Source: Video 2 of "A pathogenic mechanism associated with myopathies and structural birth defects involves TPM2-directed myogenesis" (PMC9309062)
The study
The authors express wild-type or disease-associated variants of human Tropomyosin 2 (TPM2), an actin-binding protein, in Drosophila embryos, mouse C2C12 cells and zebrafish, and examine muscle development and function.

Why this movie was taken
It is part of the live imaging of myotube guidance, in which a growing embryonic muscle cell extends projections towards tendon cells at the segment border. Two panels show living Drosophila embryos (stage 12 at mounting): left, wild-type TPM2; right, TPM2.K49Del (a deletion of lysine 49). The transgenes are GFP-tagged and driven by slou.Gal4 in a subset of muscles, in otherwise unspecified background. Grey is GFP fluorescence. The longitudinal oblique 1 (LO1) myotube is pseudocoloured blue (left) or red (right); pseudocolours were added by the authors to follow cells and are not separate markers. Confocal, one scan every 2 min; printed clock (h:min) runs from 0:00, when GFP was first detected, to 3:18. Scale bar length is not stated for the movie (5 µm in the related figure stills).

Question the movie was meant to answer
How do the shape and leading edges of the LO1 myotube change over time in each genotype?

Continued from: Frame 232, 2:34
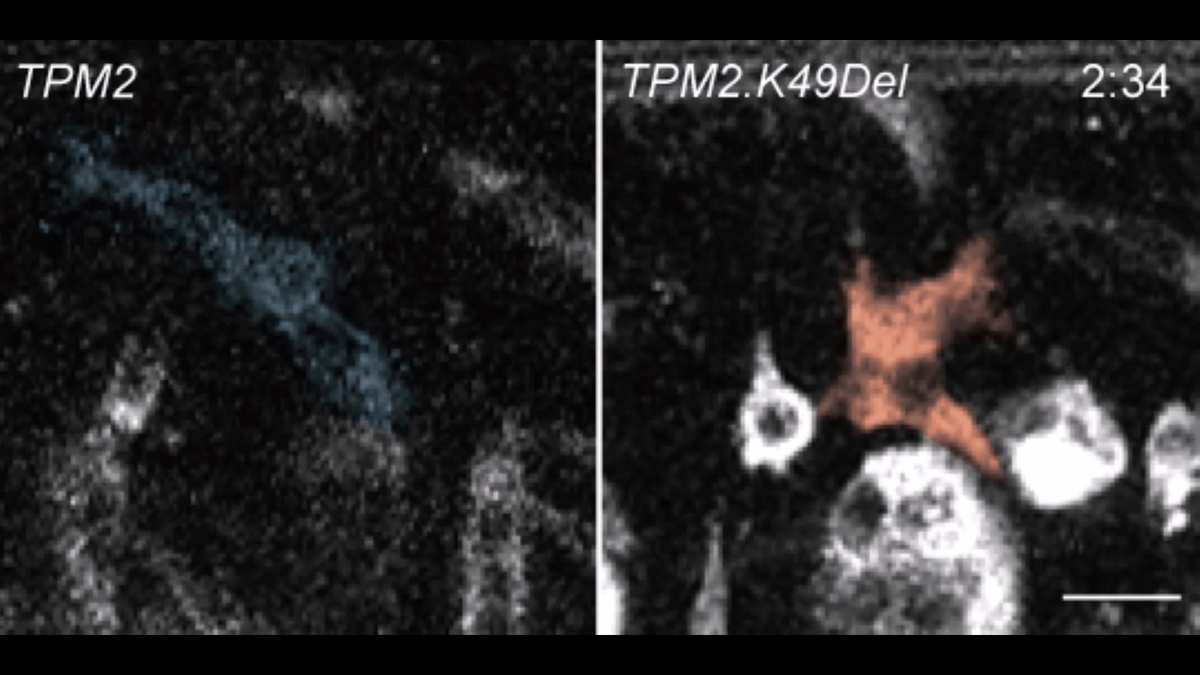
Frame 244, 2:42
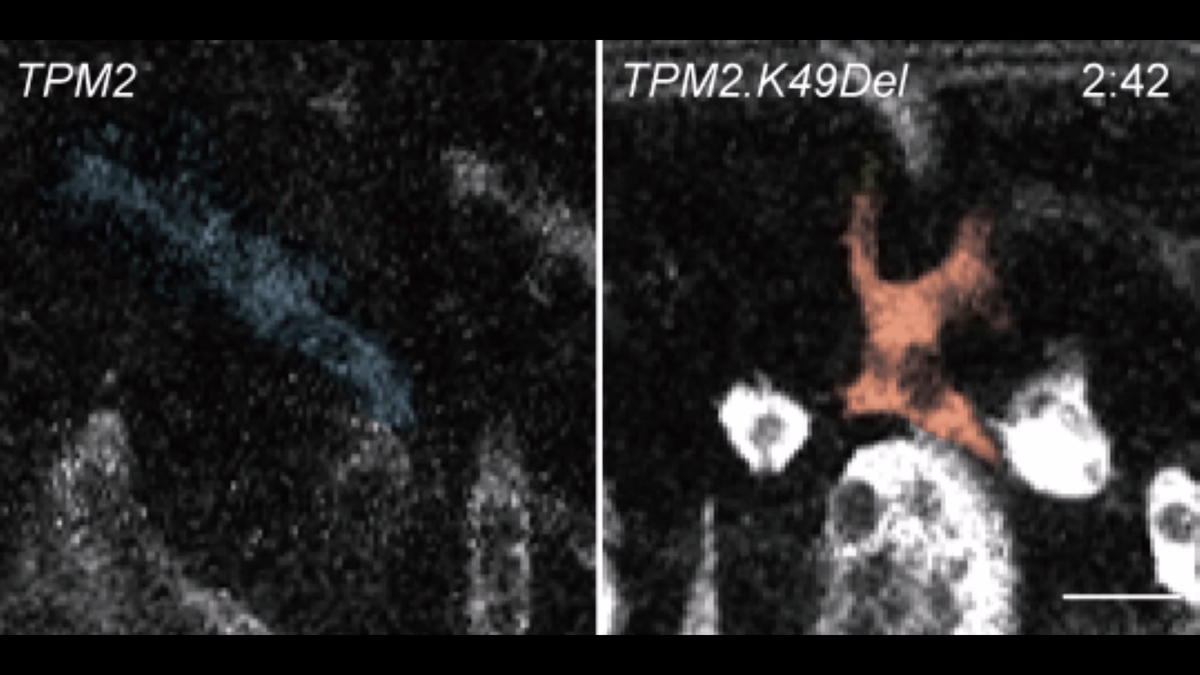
The K49Del LO1 myotube now puts its outgrowth into the upper-left front without giving up the others. That broad corner becomes a thin, long horn by 2:36 and stays extended to 2:40; at 2:42 its outermost part is faint and marked separately by the authors, so it may no longer belong to LO1. The upper-right horn also reaches farther, though part of this is the surrounding tissue shifting the same way. The centre narrows into a waist and the sideways lower point largely withdraws by 2:36, so cytoplasm is probably being drawn into the horns as actin extends them. The lower process holds its reach relative to the large labelled cell, so LO1 spans more distance, but along a forked rather than single axis. K49Del thus still permits rapid protrusion; selection among fronts remains the likelier defect.

The wild-type LO1 nearly keeps its length and axis. Its bulge puts out a side projection at 2:38 that is gone by 2:40, another transient probe, while faint branches reappear at its upper end by 2:42.

The nearby K49Del-expressing cell loses its upward process by 2:36, briefly points the opposite way from LO1, then compacts.

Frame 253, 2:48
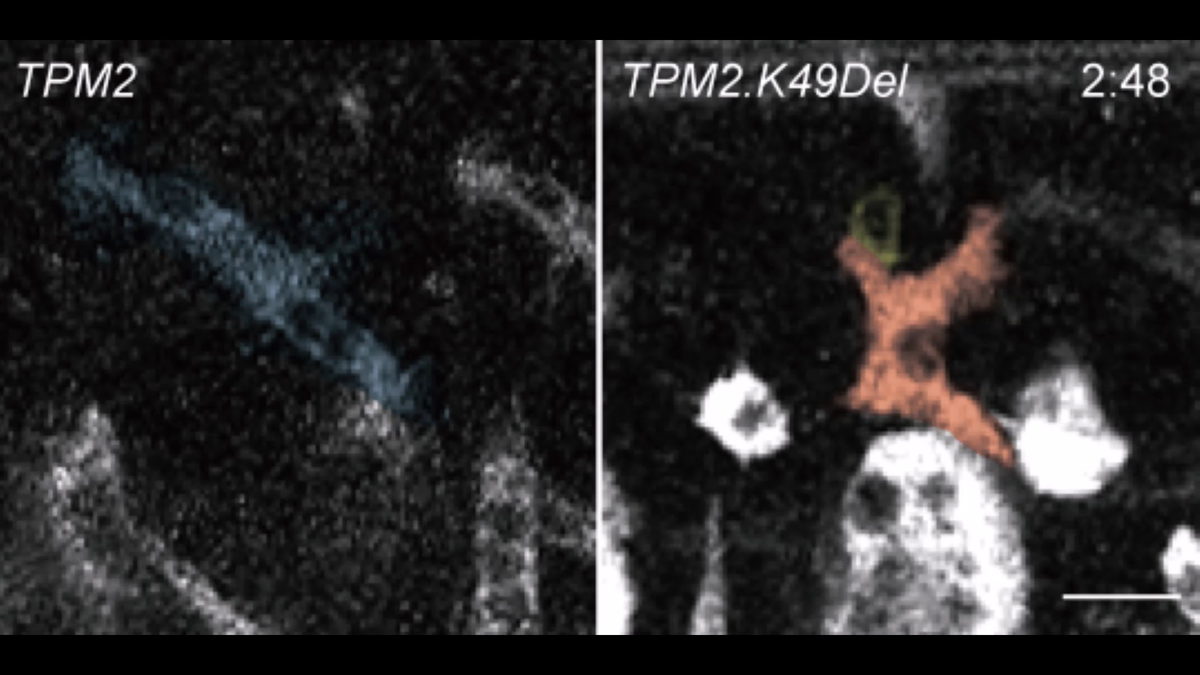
The K49Del LO1 myotube loses the outer part of its upper-left horn within minutes, so that front was again not stabilised. From 2:44 the horn shortens and thickens while a dim, separately pseudocoloured body takes the place of its tip; by 2:48 this is a small ring around a GFP-poor centre, more like a small cell than a protrusion, still touching the horn. Its continuity with the former tip fits a piece pinching off, and the authors' legend describes a motile cell pinching off this LO1. A dim cell arriving from another depth could look similar, and the presumed LO1 nucleus stays in the cell body, so a nucleus in the small cell would need another source. The upper-right horn persists and the lower process holds its reach, leaving a forked cell.

The wild-type LO1 keeps its axis, losing its faint upper branches by 2:44 and sending out a side projection at mid-body from 2:46 that is still present.

The nearby K49Del-expressing cell crawls away from LO1: a front lobe forms while its probable nucleus lags behind a waist at 2:46, then the body catches up and compacts.

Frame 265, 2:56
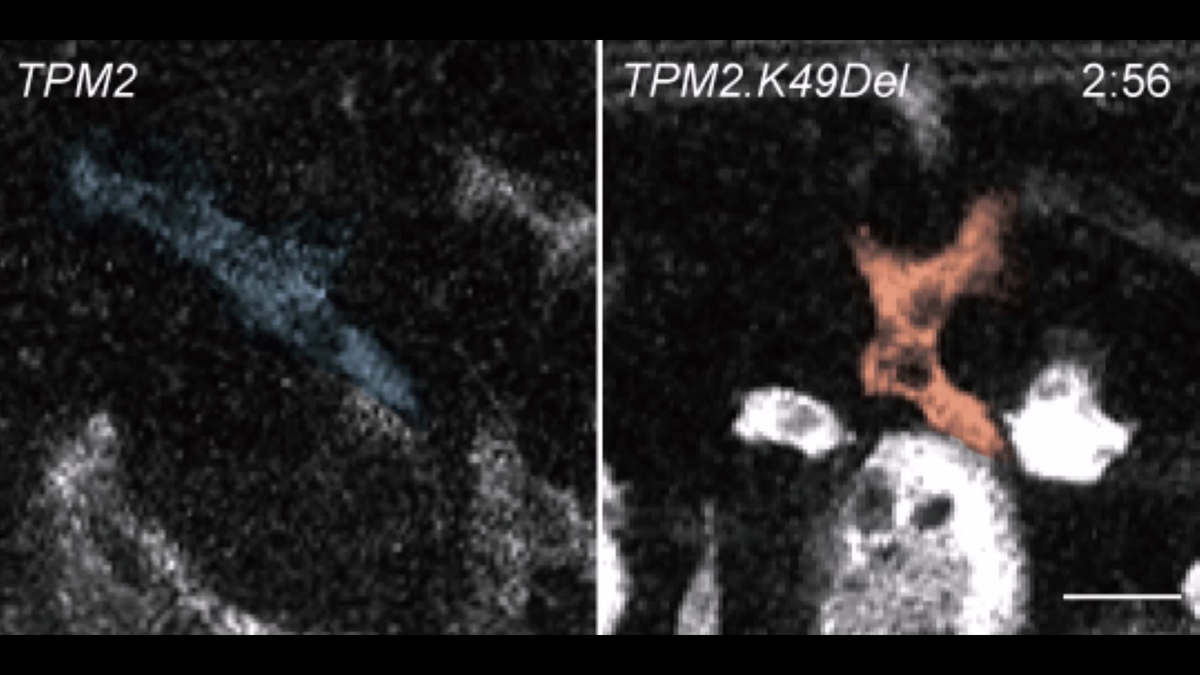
The K49Del LO1 myotube separates from the small dim cell at its upper-left horn and keeps its forked front while remodelling its lower body. The small cell is still joined to the horn at 2:50, sends out a fine side filament through 2:52, parts from it across a dark gap by 2:54 and is gone by 2:56, probably out of the focal plane. This sequence completes the pinching off described in the authors' legend and argues against fusion, although its origin from LO1 is not proven in this view. The horn it leaves is short; the upper-right horn frays and extends slightly, so there is still no single axis.

The lower corner reaches out at 2:50-2:52, then rounds off by 2:56, and the lower process holds its reach. The presumed nucleus shifts toward the horns as a darker, irregular cavity opens below it from 2:54. This could be a second nucleus, but the earlier gap that opened and vanished makes a fold or vacuole equally plausible.

The wild-type LO1 keeps its two-ended axis, but its mid-body projection has now persisted for about 10 min and broadened, outlasting recent probes.

The nearby K49Del-expressing cell reverses again, extending a tail toward LO1 at 2:54 and moving that way.

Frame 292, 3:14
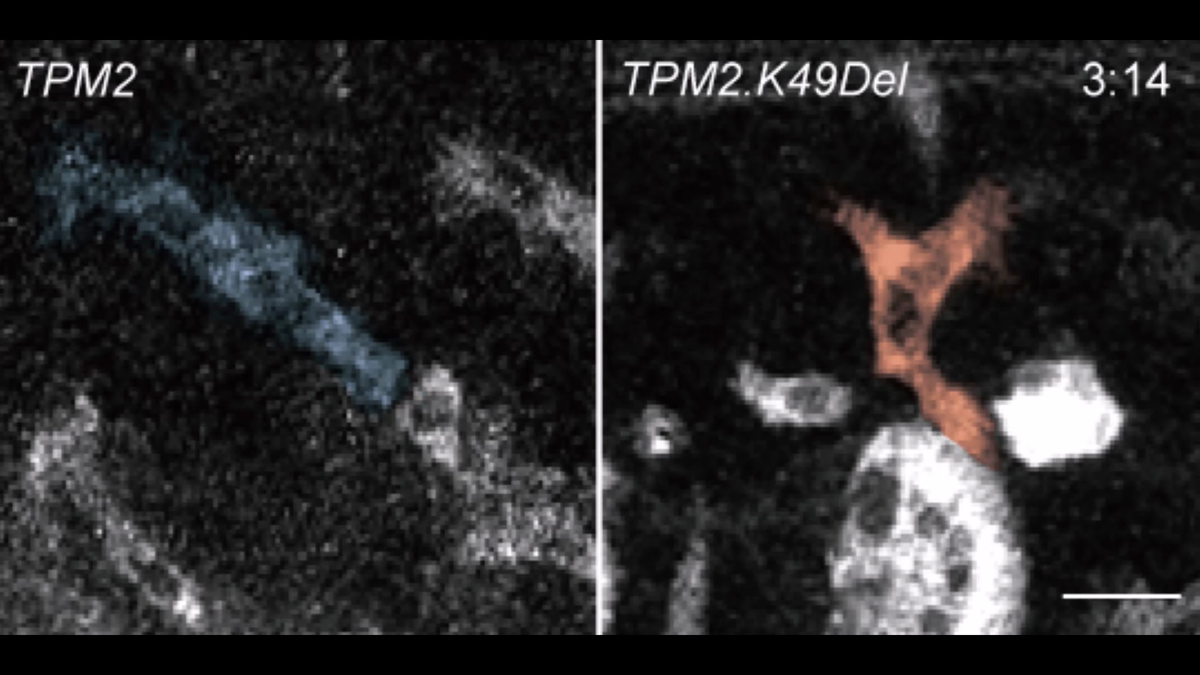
The wild-type LO1 myotube settles back onto a single axis, while the K49Del myotube stays forked. In the wild type, the mid-body projection shrinks from 2:58 and is largely absorbed by 3:08, so it was a longer-lived probe rather than a new axis. The lower end changes from a taper at 3:04 to a blunt front by 3:08-3:14, with a labelled cell against it from about 3:10, so that contact, rather than a tendon, could shape it. The upper end splays again; the tendon cells are unlabelled.

In K49Del, the upper-right horn barely moves, while the upper-left horn shortens and then regrows with a frayed tip, so one extra front is now steady and the other is not. The lower corner extends a spike that meets a process from the nearby labelled cell around 3:02-3:04. Both withdraw, nearly meet again at 3:10, then part as the neighbour moves away; no fusion is seen. The corner is absorbed by 3:14, leaving a narrow neck, and the lower process gains little reach. The darker cavity divides into two compartments, then becomes one oval, so a vacuole, a fold or a second nucleus all remain possible.

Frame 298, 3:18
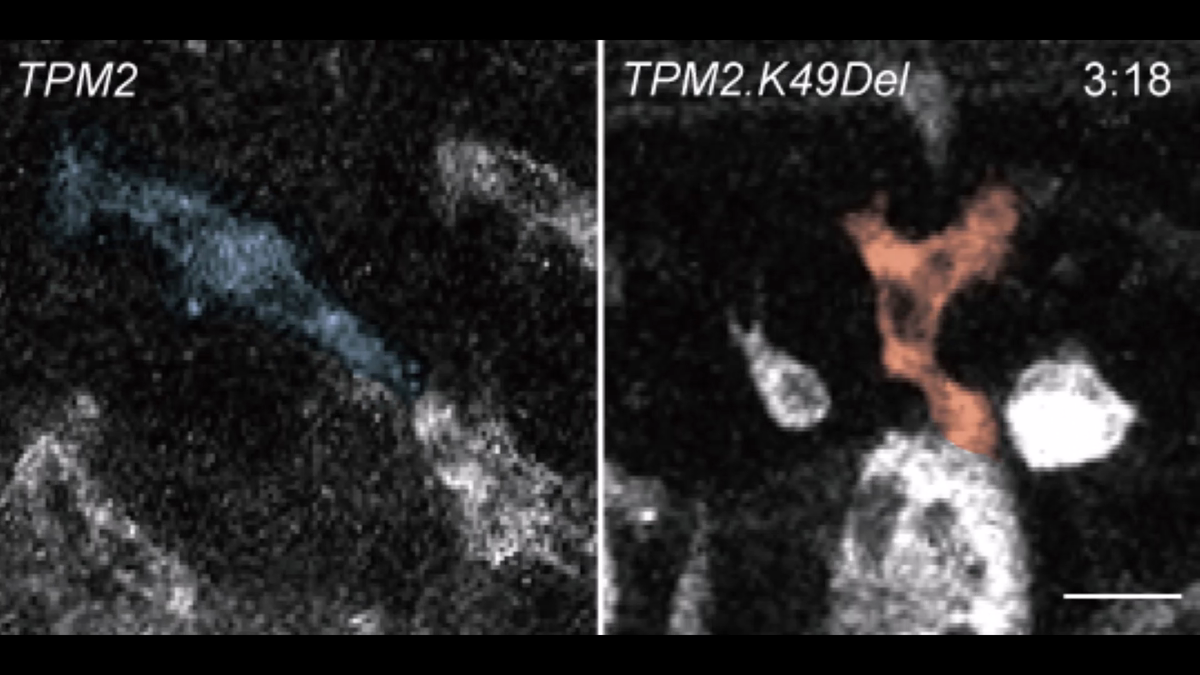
The movie ends with the wild-type LO1 myotube as a two-ended spindle and the K49Del myotube still forked. The wild-type lower end loses its blunt front and tapers by 3:18 beside the labelled cell below it, while the mid-body thickens and the upper end stays splayed.

In K49Del, the frayed upper-left horn shortens into a blunt tip and the upper-right horn rounds but keeps its reach. That upper-right front has held nearly the same place for about 20 min, as an anchored end would; the authors' legend says a third leading edge appeared to attach to a tendon cell without naming which, and no tendon marker shows it here. The lower process swells as its tip draws back slightly, although its border with the large labelled cell depends on the authors' colouring. The darker cavity is a smooth oval, still possibly a nucleus.

The nearby K49Del-expressing cell redirects again, extending a process away from LO1 by 3:16. With one cell per genotype and unlabelled tendons, K49Del-specific misguidance is supported, not proven. A wild-type LO1 in the authors' companion movie also keeps a side branch for more than an hour, so a third front alone is not diagnostic of the variant.

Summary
A founder-derived myotube finds its tendon by extending actin-rich leading edges at its ends and suppressing extensions elsewhere. Tropomyosin coats actin filaments, and fly work links it to actin accumulation at the leading edge [PMC11417883], so a variant could disturb guidance before sarcomeres form. Both LO1 myotubes lengthened by about a third by 0:26. The wild-type cell largely resolved an early fork by 0:26, moved its upper tip sideways from about 1:00, was longest near 2:00 (about half longer than at the start), then shortened by about a tenth and remained a two-ended spindle until 3:18. It still probed sideways, most persistently from 2:46 to about 3:08, but absorbed each probe. The K49Del myotube matched wild-type length at about 0:36-0:40, then withdrew its upper process from 0:42 to 1:02, split that end into two horns by 1:10 and became four-cornered from about 1:22. Most fronts shrank, regrew or exchanged positions. The upper-left horn shot out at 2:36; its tip region gave way to a small cell that separated by 2:54, which the authors describe as pinched off. The upper-right horn persisted from about 2:12 and barely moved after 2:56. The cell ended forked, with a stubby lower process and little net gain in length. K49Del therefore permitted protrusion and early elongation, but this cell did not keep one axis. Misregulated actin turnover or contractility is a plausible cause; neither was imaged.

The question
The wild-type LO1 changed from a bent, forked cell to a long spindle with two opposed leading edges; its side projections were temporary. The K49Del LO1 changed from a narrow two-ended rod to a multipolar and finally forked cell, in which one extra front stayed while others came and went. Frames at 0:00, 0:36, 1:14, 2:24 and 3:18 show this divergence; 2:48 shows that the wild type also branches but keeps its axis. The steady upper-right front fits the authors' reading that a third leading edge appeared to attach to a tendon cell, but attachment cannot be seen without a tendon marker. The movie answers the descriptive question clearly for these two cells. It answers only partly whether K49Del causes misguidance: there is one cell per genotype, starting shapes differ, the wild-type signal is dim, and a wild-type LO1 in the companion Supplemental Video 1 also keeps a side branch from about 2:00 to its end at 3:26.

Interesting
1. A nearby K49Del-expressing cell repeatedly reverses direction (for example 2:18-2:34 and 2:54-3:16) and touches the large labelled cell (2:20-2:24) and LO1 (3:02-3:04) without visible fusion. This is probably normal for its cell type: in the companion wild-type recording a similar labelled cell leaves its neighbour at about 2:42, reaches LO1 and changes shape and direction. The reversals are clear, the cell's identity is not. Track identified cells in both genotypes with founder, myoblast and membrane markers.

2. A small cell appears at the tip of the K49Del upper-left horn and separates between 2:42 and 2:54. It may be a fragment pinched off LO1, as the authors state, or a dim cell that met the horn and left; a separate dim cell approaches LO1 in the other K49Del embryo. The separation is clear, the origin less so. Image volumes with nuclear and membrane markers to see whether it carries a nucleus and shares membrane with LO1.

3. The wild-type LO1 becomes more oblique from about 1:00 to the end. Its upper tip moves sideways farther than nearby cells, which fits steering at the choice point described for the dorsal LO1 leading edge [PMC11417883]; later its lower end rises by about as much as the labelled cells around it, so tissue movement probably adds the rest. Confidence is moderate. Track LO1 against labelled tendon cells and segment borders.

